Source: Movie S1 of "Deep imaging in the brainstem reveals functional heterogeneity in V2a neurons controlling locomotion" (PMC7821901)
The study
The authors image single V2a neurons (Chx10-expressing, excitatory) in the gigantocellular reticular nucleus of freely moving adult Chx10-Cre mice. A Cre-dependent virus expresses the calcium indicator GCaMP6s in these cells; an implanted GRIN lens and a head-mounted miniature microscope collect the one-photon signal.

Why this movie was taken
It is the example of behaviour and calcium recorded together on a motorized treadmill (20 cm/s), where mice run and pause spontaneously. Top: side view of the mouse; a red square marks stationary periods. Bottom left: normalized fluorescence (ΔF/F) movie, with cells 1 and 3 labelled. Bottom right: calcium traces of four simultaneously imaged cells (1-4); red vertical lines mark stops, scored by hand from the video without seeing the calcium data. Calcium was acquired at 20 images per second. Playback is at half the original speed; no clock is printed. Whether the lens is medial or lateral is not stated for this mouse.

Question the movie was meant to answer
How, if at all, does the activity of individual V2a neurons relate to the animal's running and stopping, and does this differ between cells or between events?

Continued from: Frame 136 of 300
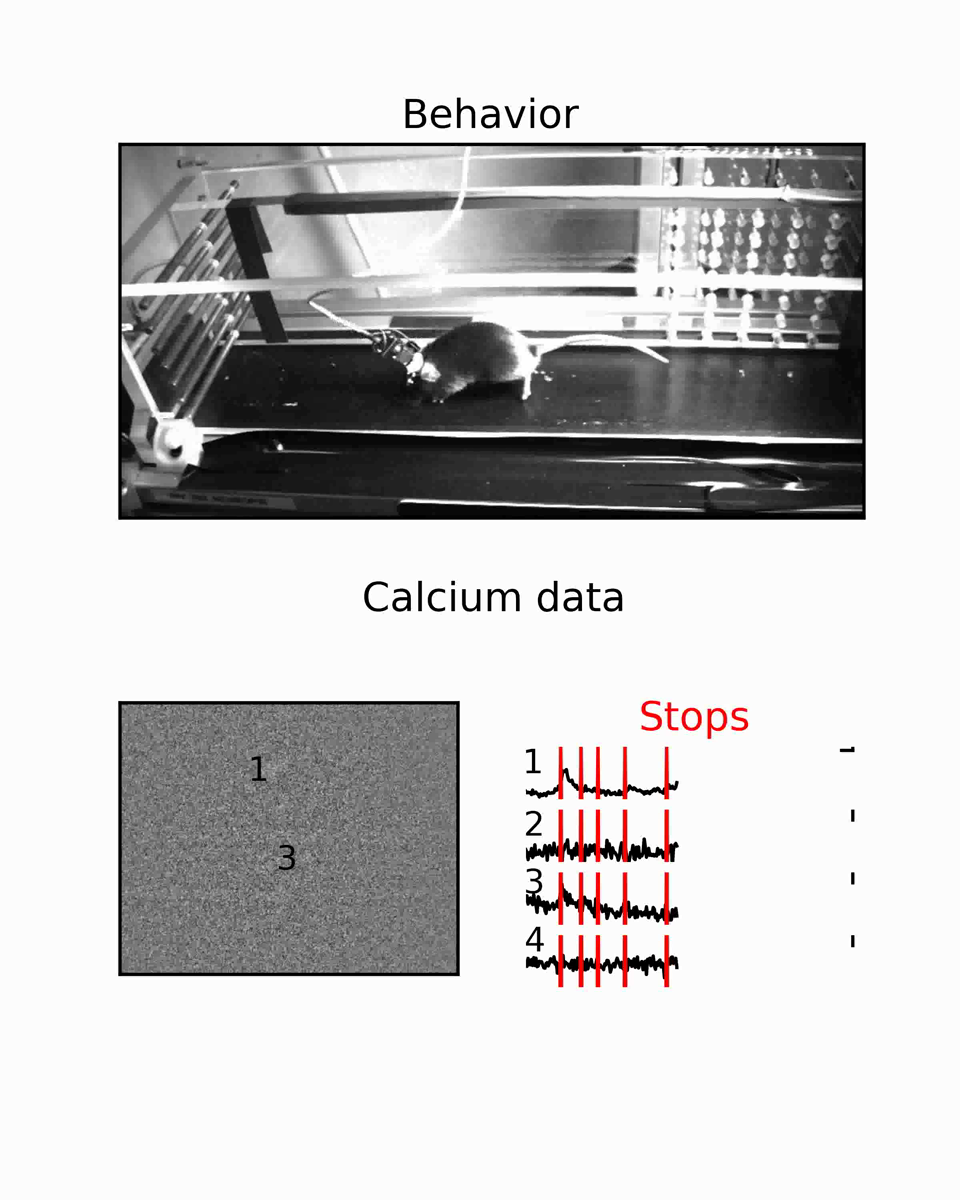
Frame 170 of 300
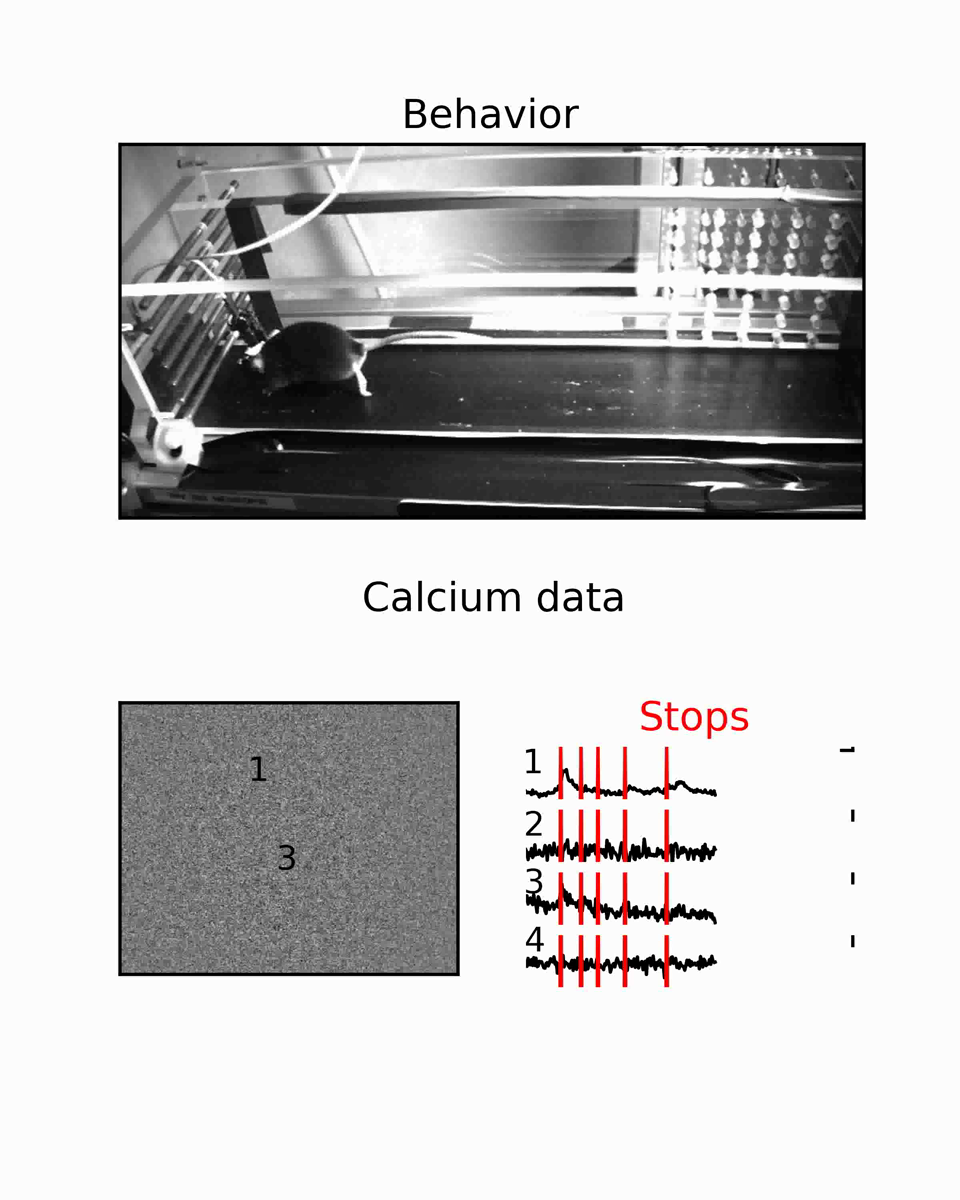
The mouse halts again without a scored stop, and cell 1's second calcium rise peaks as this halt begins. The hindlimb makes one swing under the rump and then stays planted with the head low and the back arched, while the belt carries the animal rearward at close to belt speed. The pause lasts about eight frames, much like the shorter scored ones. Full stance and swing cycles then return and take the mouse back to the front.

The transient reaches a little over half the height of the first burst, and cell 1's spot is faint in the ΔF/F image. Cell 1 was already climbing before the limbs settled, as at the first scored stop, so this supports my suggestion of a coming halt over a late response to the fifth stop. The calcium decays during the pause and is near baseline as strong running resumes, which again argues against vigorous running as the trigger. The arched posture remains another possible cause. The hand-scored stops evidently do not include every pause.

Cell 3 dips again near the end of the forward push, where lower firing and brain movement both remain possible. Cells 2 and 4 show no sustained response, so recruitment remains cell-specific.

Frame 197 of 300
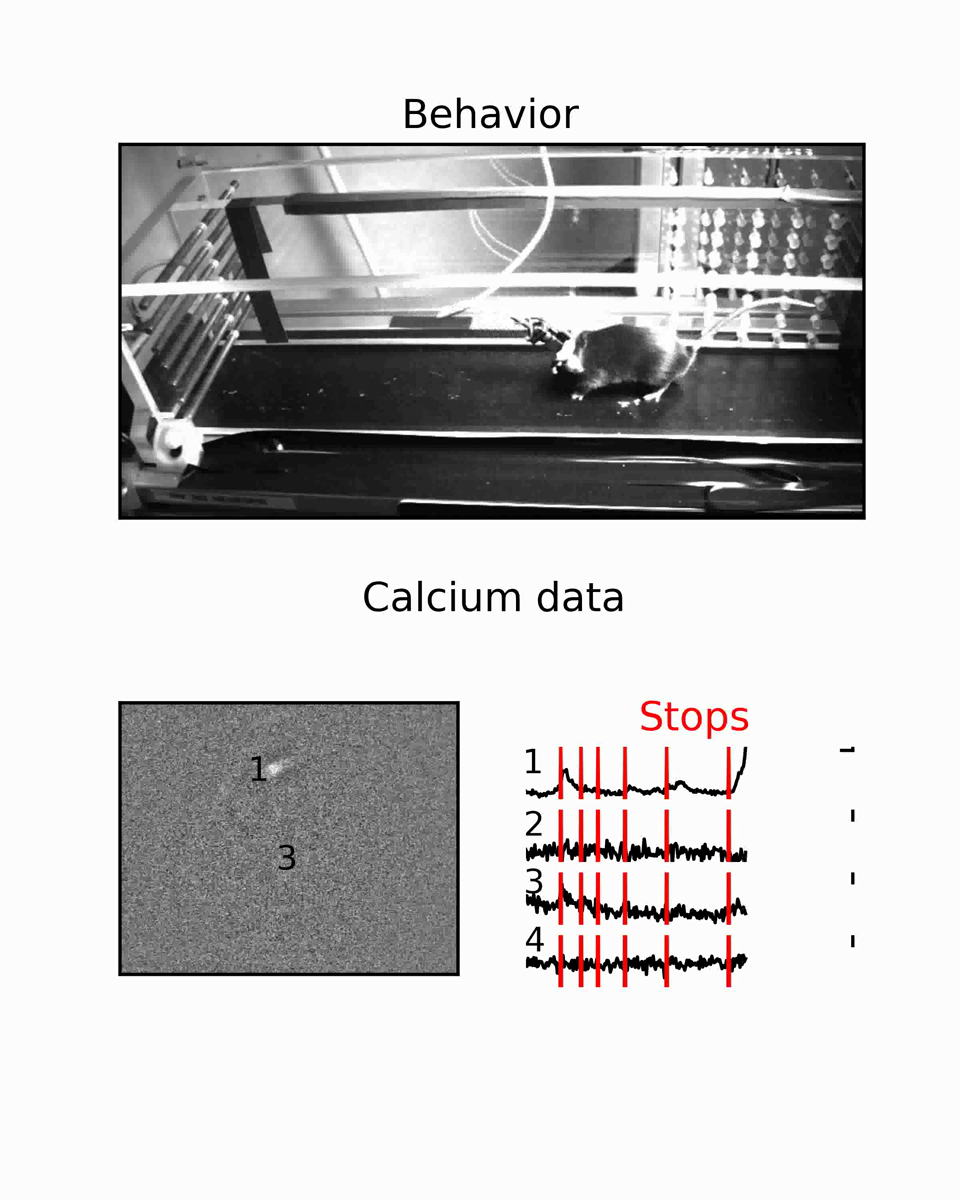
Cell 1 now fires its strongest burst so far, as a sixth halt settles into a prolonged pause. The mouse takes a last stance from the front of the treadmill, and its hindlimb is still trailing as the stop is scored. It sets that foot down beneath the rump, then nearly holds its posture while the belt carries it rearward. The stationary marker clears well before any new step, so it does not span the whole pause.

Cell 1 is still nearly flat for about five frames after the stop, then climbs steeply to nearly twice its first peak. Its bright, local spot favours real spiking over brain movement. At the first, fourth and fifth stops its calcium rose sooner, so GCaMP6s lag explains this delay poorly, and so long a climb suggests that firing continued into the pause. Cell 1 may therefore help hold stepping off, or respond to posture or backward transport.

Cell 3 also rises from its recent low, though modestly and without a clear spot, which partly revives the idea of stop-related firing. Cell 4 shows no matching rise. Cell 2 instead stays near the bottom of its plotted range during cell 1's climb. Lower firing is possible, but background subtraction beside so bright a cell could also pull its trace down.

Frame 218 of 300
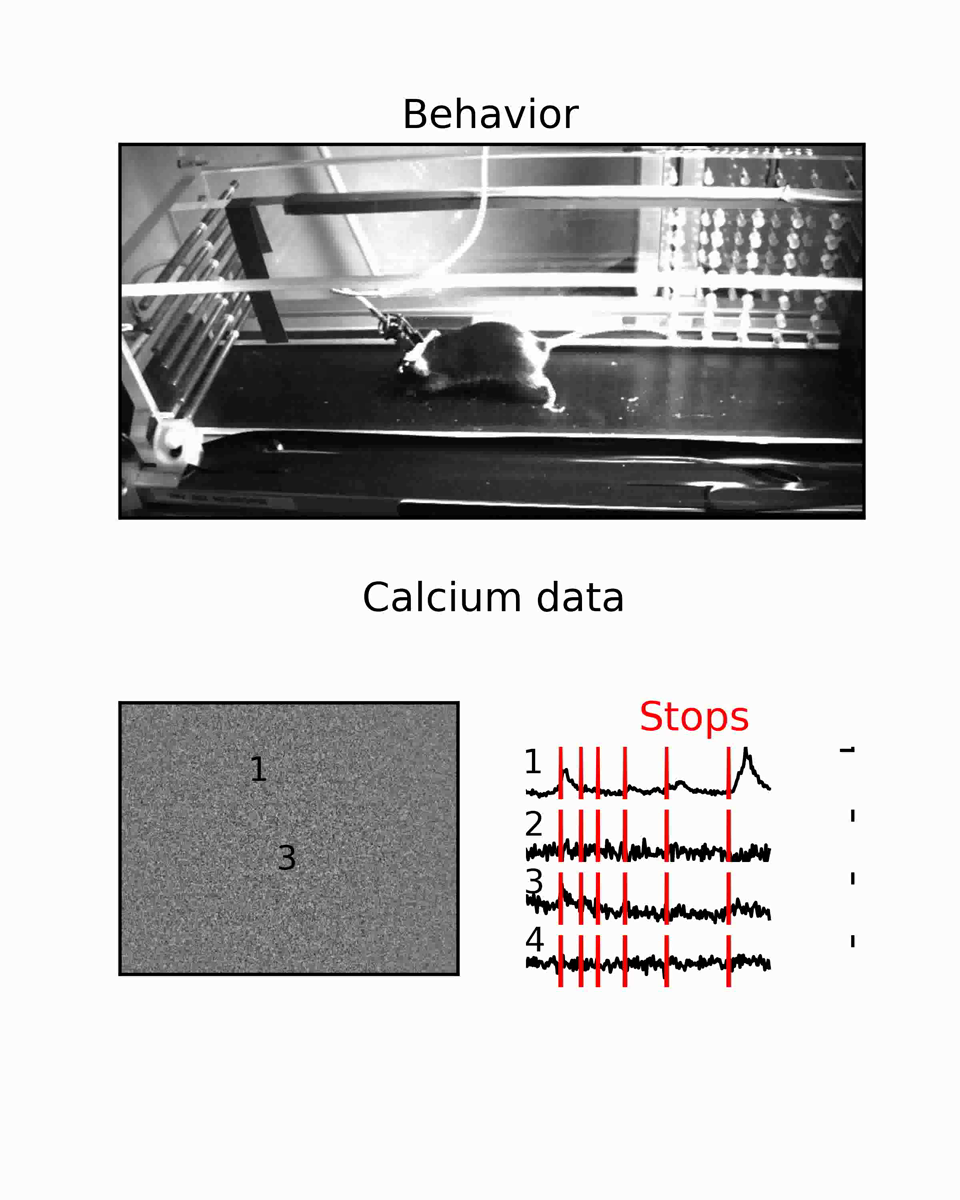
The sixth halt ends and the mouse's spinal stepping circuits restart as cell 1's burst subsides. Cell 1's calcium peaks while the limbs are still nearly motionless and is already turning down as the belt carries the mouse to its rearmost point. The backward drift then ends, the hindlimb passes into an extended stance, and further stepping drives the animal forward past the belt speed. Over the same stretch cell 1 falls most of the way to baseline and its spot fades.

Because GCaMP6s decays slowly, cell 1's firing probably dropped before stepping became visible. That order fits a signal that helps hold stepping off and is then withdrawn, but a burst that merely reports the pause could look the same. Backward transport alone is now a weaker explanation, since it continued as the calcium began to fall.

Cell 3 stays slightly above its recent low into the restart, so its modest rise is not clearly confined to the halt. Cells 2 and 4 only jitter.

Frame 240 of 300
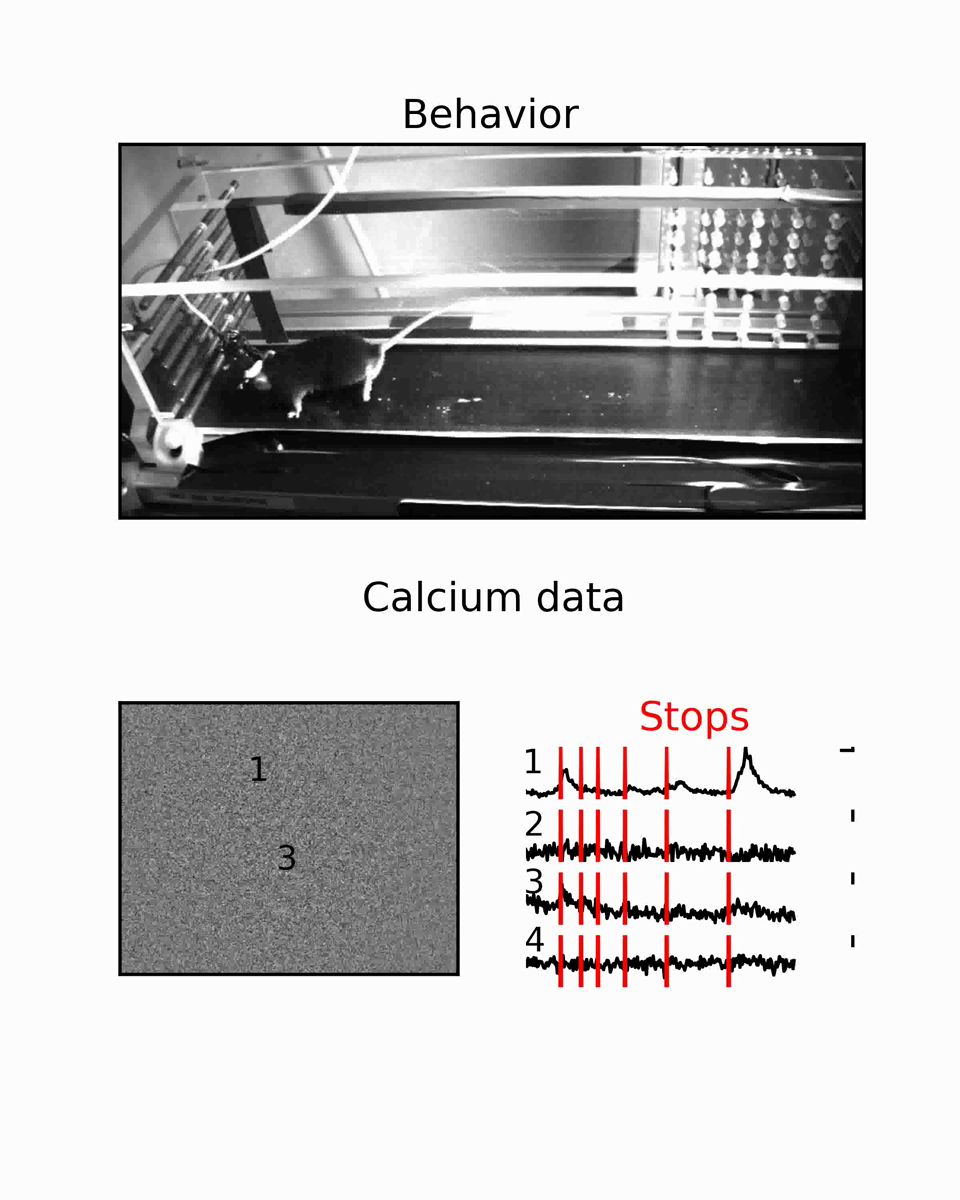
The mouse's spinal stepping circuits are back in sustained locomotion, and cell 1 has fallen silent, or nearly so. The hindlimb pushes off behind the body and the animal quickly gains ground. Near the front it then only matches the belt, while the limb swings under the trunk, passes through stance and repeats the cycle. No new stop is scored.

Cell 1's calcium completes its decay and flattens at baseline, with no spot in the ΔF/F image. It shows no second rise as the mouse accelerates or settles to belt speed, so its largest burst belongs to the sixth pause rather than to the restart or to running. The tail of the signal during the first steps is probably GCaMP6s decay, not continued firing.

Cell 3 drifts back toward its earlier low as stepping continues. Lower firing during locomotion would fit, but the change is gradual and close to its noise, so baseline drift remains possible. Cells 2 and 4 only jitter.

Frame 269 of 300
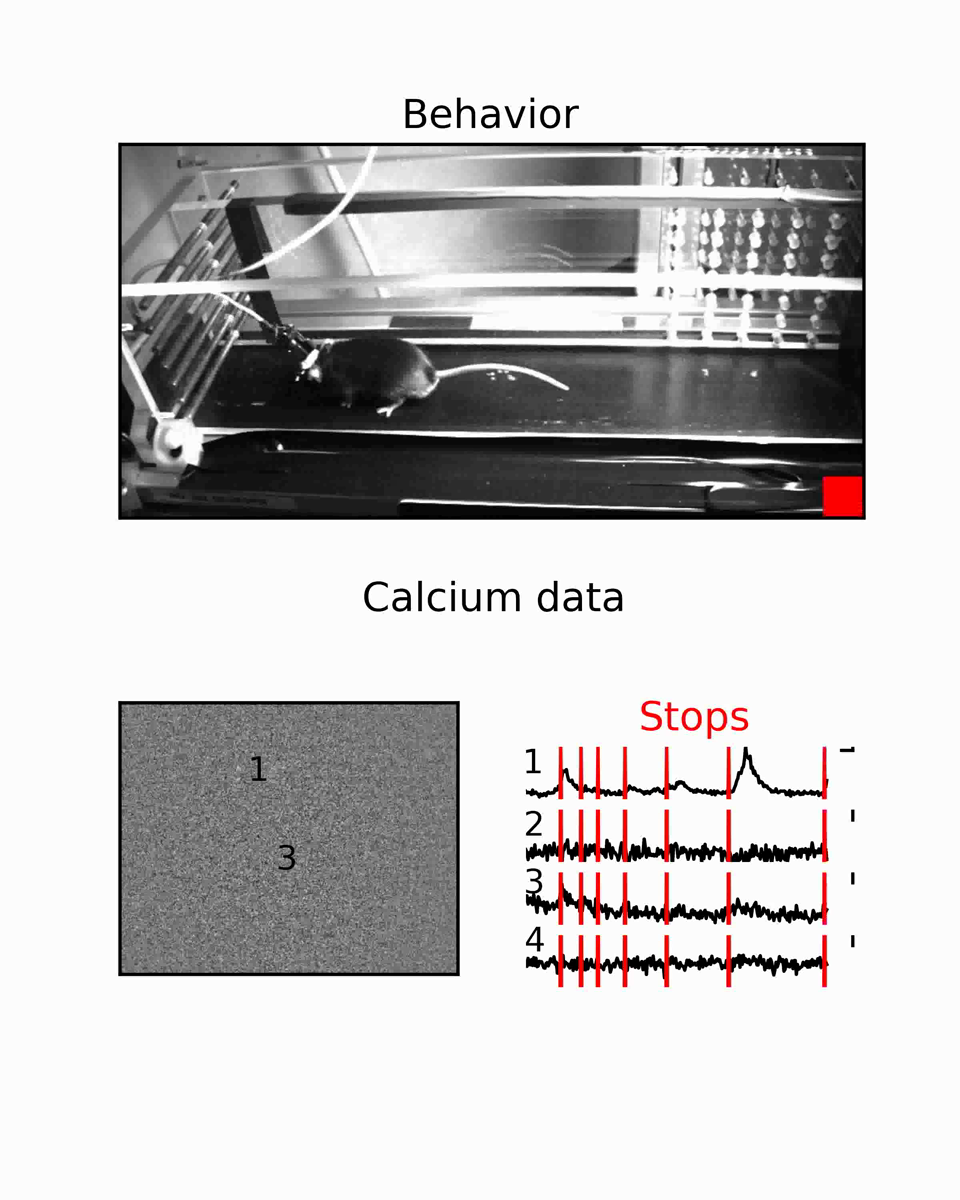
The mouse steps at about belt speed for most of this interval, then makes a seventh scored stop, and cell 1 begins to climb as it does. The animal first loses ground with a hindlimb planted beneath the rump, then pushes back to the front and holds its place as the limb changes position again. At the end the belt carries it rearward with its hindlimb posture little changed, so the spinal stepping circuits have probably just stopped cycling.

Cell 1 stays flat through both the lapse and the recovery, so briefly losing ground while still stepping does not recruit it. Its calcium turns up in the same frame as the stop and reaches about 40% of its first peak within a few frames, though no clear spot has appeared in the ΔF/F image. Because GCaMP6s lags spiking, it probably began firing at or slightly before the scored stop, much sooner than in the sixth pause. Cell 3 remains low, and cells 2 and 4 only jitter. How cell 1 responds if this pause lengthens will be the useful test.

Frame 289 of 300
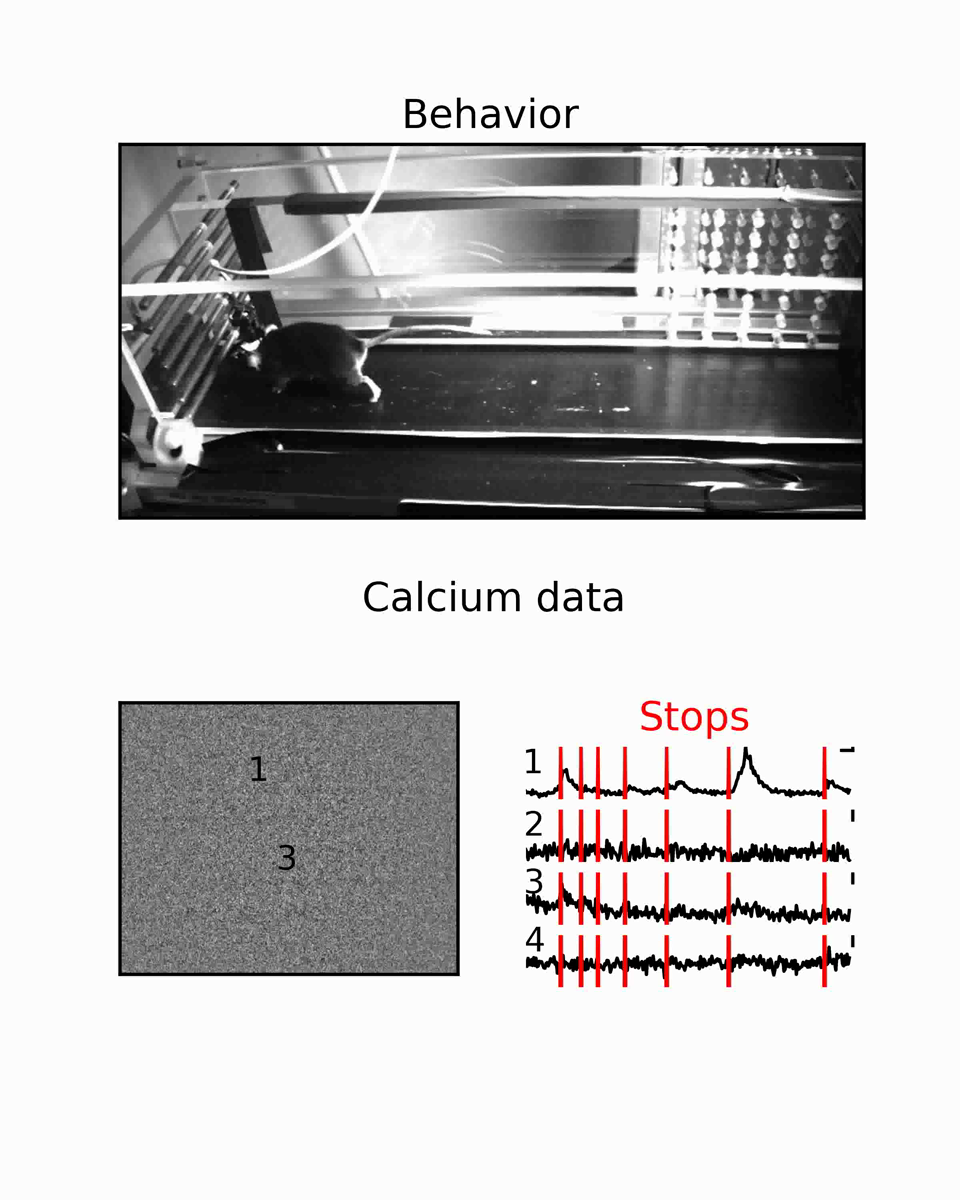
Cell 1's response to the seventh halt turns out small and brief, and it fades as the spinal stepping circuits restart. Its calcium peaks soon after the stop, while the hindlimb keeps nearly the same posture and the belt carries the mouse rearward. The foot then passes into extended stance, swings forward and extends again, and the animal outpaces the belt while cell 1 decays to near baseline.

This peak is a little over half the height of the first burst, and cell 1's spot is at most faint in the ΔF/F image, so the cell probably fired only briefly. Its timing, starting with the stop, resembles the first and fifth halts more than the delayed sixth. Cell 1's recruitment is therefore graded and unreliable: it was strongest in the long sixth pause and not clear at the second and third stops. Pause length alone does not explain this, since the first, second and fourth pauses lasted about equally long yet drew a large burst, no clear response and a weak one.

Cell 4 makes the largest excursion of its trace just after the stop and stays slightly raised for a while, a possible response that one event cannot confirm. Cells 2 and 3 show no clear response, so stop-related activity remains cell-specific.

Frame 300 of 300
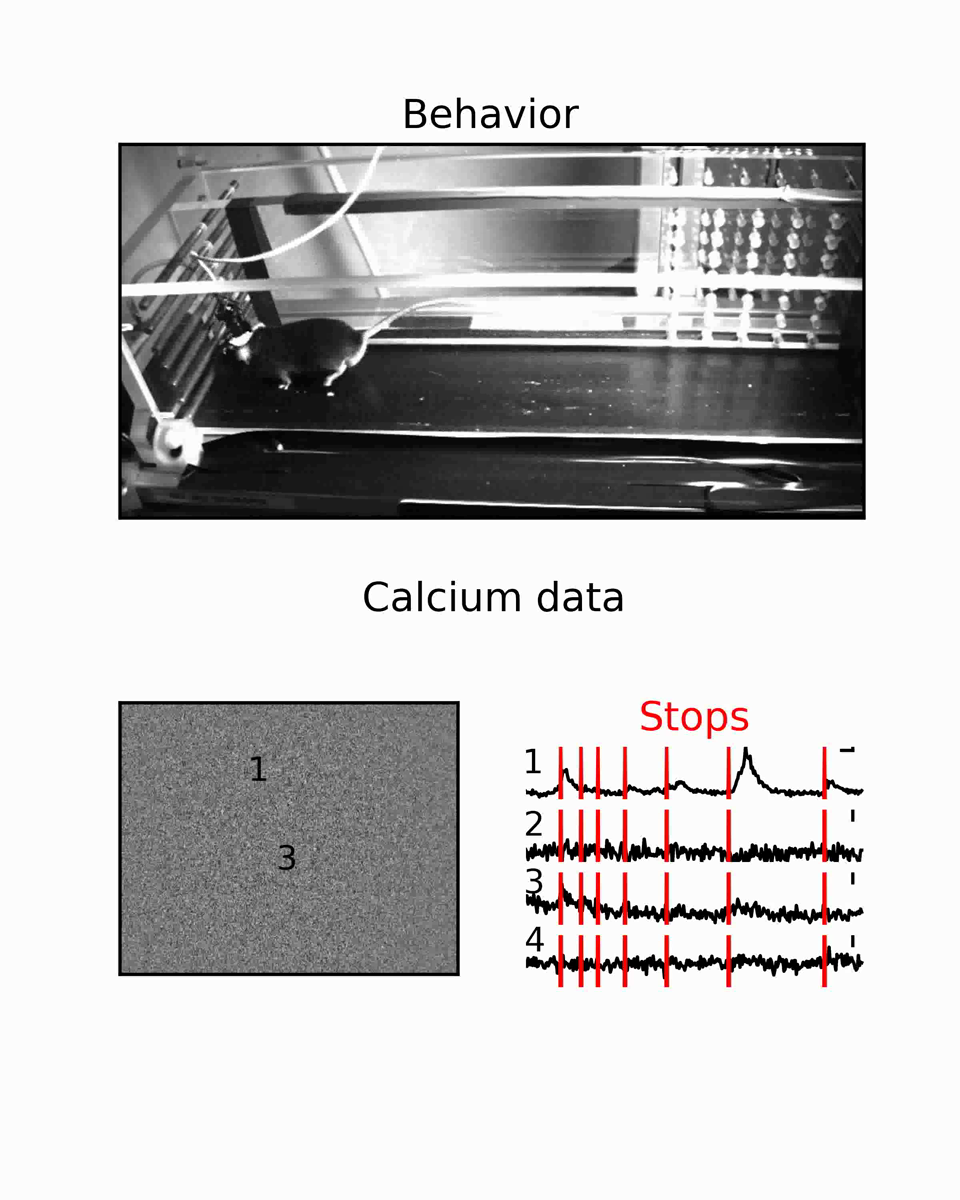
The mouse's spinal stepping circuits keep cycling to the end of the movie, with no further stop scored, and cell 1 stays silent or nearly so. The hindlimb swings under the trunk and returns to stance about twice, roughly matching the belt. Cell 1's calcium remains near baseline after its small response to the seventh halt, as in earlier sustained running, and a slight upturn in the last frames is too short to read. Cells 2, 3 and 4 show no clear transient.

Across the movie, cell 1 behaves as a stop-related neuron, not one that drives each step or tracks speed. Its recruitment is variable: largest at the sixth halt, large at the first, about half that at the seventh and at the unscored halt after the fifth, weaker at the fifth and fourth stops, and not clear at the second and third. Cell 3 rises clearly at the first and modestly at the sixth, cell 4 perhaps at the seventh, and cell 2 has no consistent relationship. Different halts probably recruit different subsets of V2a neurons, but these correlations cannot separate causing a stop from reporting its posture or sensory consequences.

